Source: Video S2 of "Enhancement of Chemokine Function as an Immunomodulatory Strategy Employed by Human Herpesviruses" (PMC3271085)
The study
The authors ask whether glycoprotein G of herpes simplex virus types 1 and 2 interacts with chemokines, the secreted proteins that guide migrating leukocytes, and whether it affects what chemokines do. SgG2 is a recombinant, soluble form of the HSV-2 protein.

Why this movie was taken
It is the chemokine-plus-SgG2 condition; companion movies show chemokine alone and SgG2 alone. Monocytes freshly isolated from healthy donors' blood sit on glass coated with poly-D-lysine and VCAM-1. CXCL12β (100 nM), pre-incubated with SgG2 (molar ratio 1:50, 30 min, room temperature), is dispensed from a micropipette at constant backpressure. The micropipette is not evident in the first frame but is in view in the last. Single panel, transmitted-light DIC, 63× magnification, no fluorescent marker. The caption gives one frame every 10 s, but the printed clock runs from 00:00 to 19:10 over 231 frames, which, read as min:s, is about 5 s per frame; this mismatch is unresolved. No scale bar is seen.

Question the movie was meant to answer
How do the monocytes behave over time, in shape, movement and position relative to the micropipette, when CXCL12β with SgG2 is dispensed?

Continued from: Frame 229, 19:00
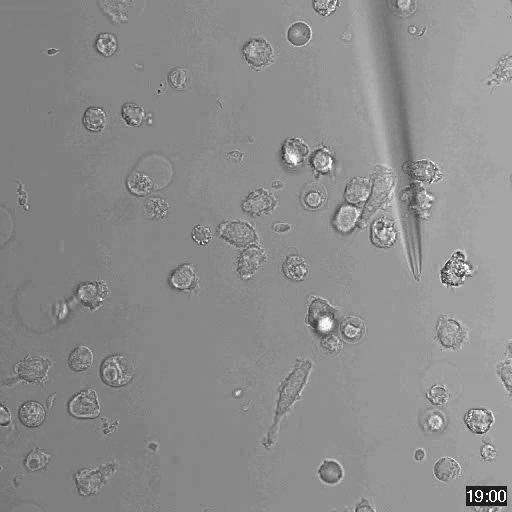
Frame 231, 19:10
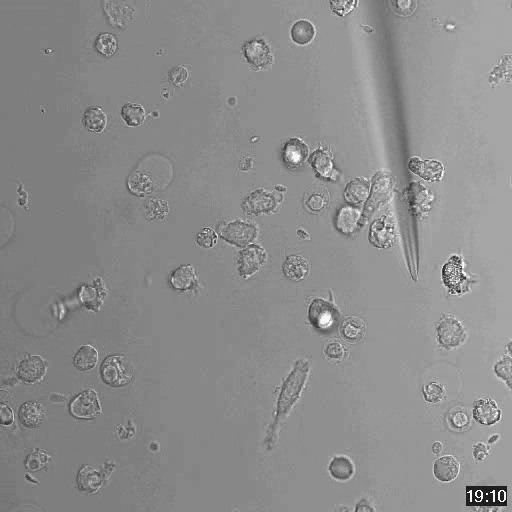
At the end of the movie the monocytes are still remodelling their fronts under a nearly still source, but 10 s is too short for clear net migration. The small cell beside the bright one at the upper left of the cluster sends a blunt lobe down and rightward, roughly toward the tip, which would fit actin assembly still biased by Gi signalling. A cell farther left gains a small rounded lobe on its pipette-facing side, but a loose particle reaches the same spot, so this may be a bleb or something stuck to it rather than a guided front. Others do not conform: the granular cell reshapes with its ruffles on the side away from the opening, the cell with the smooth sphere grows a thin process pointing mostly upward, and the ruffled monocyte at the shaft contracts into a smoother, two-lobed body. The spread cell narrows its upper end. Loose cells still drift rightward.

Overall, CXCL12β with SgG2 attracts many monocytes and they repeatedly re-aim at a moved source, though unevenly; whether SgG2 enhances this requires the companion movies.

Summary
Monocytes anchored to VCAM-1 and poly-D-lysine sense CXCL12β mixed with SgG2, probably through CXCR4 and Gi, assembling actin toward the source and retracting their rears with myosin II. At 00:00 the attached cells are ruffled, rounded or blebbed, without a shared direction. Soon after the pipette arrives, fronts converge on it (00:30–00:55). The source is moved, removed (01:40) and returned (01:45). By 02:35 monocytes crawl inward from several sides, and by 05:25 they crowd around the opening. When the source moves on, the group follows; one cell meets the tip at 08:25, balloons around it and is dragged off with the pipette by 09:55. Followers stall, then advance again by 12:50 and reorient as the source shifts (15:15–15:55). Late behaviour is selective: some cells approach, while others compact or stay put. Loose and damaged cells mostly drift with fluid. All times follow the printed clock, about 5 s per frame; the companion movies' clocks run at the captioned 10 s, so true intervals here may be twice as long.

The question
Many attached monocytes change from unpolarised, ruffled cells to ones with source-facing fronts and narrowed rears, crawl toward the pipette and re-aim when it moves. The movie shows this clearly: 00:00 is the baseline, 02:35 and 05:25 show convergence from opposing directions, and 08:00–15:15 shows pursuit of new positions. Movement against the drift of loose cells supports active chemotaxis, although drift may help rightward travel. The response is uneven; at 19:10 several cells remain compact or face elsewhere. In the SgG2-alone companion the area around the tip stays almost empty for most of an hour, so SgG2 by itself shows no such attraction. With chemokine alone, cells also gather and reach the tip, by about 10:50 on that movie's clock. The mixture therefore keeps CXCL12β's attraction, but single movies with different starting cells, pipette handling and clocks cannot show whether SgG2 strengthens it. That needs replicate tracks.

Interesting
1. The leading monocyte repeatedly loses and rebuilds its front on the same side (02:45–04:55). The gradient, or a short-lived internal memory, may set where actin restarts. Recurrence is clear, mechanism uncertain. Image F-actin and PI3K activity while switching the gradient off between cycles.

2. Some monocytes polarise without travelling: the right-hand spread cell keeps its tail in place for minutes, and an elongated cell low in the field barely moves between 15:15 and 19:10. α4β1 may fail to release at the rear. The stalling is fairly certain, the cause a guess. Vary VCAM-1 density, add partial α4β1 blockade or Rho-kinase inhibitor, and image adhesions.

3. A coarsely granular cell meets the pipette at 14:35 and later descends toward its lowered position, ending near it at 19:10. It may be a contaminating granulocyte that also responds to the mixture. Directed movement is moderately certain, identity weakly so. Stain for CD14, CD16, CD66b and CXCR4, then test purified cells with a CXCR4 blocker.

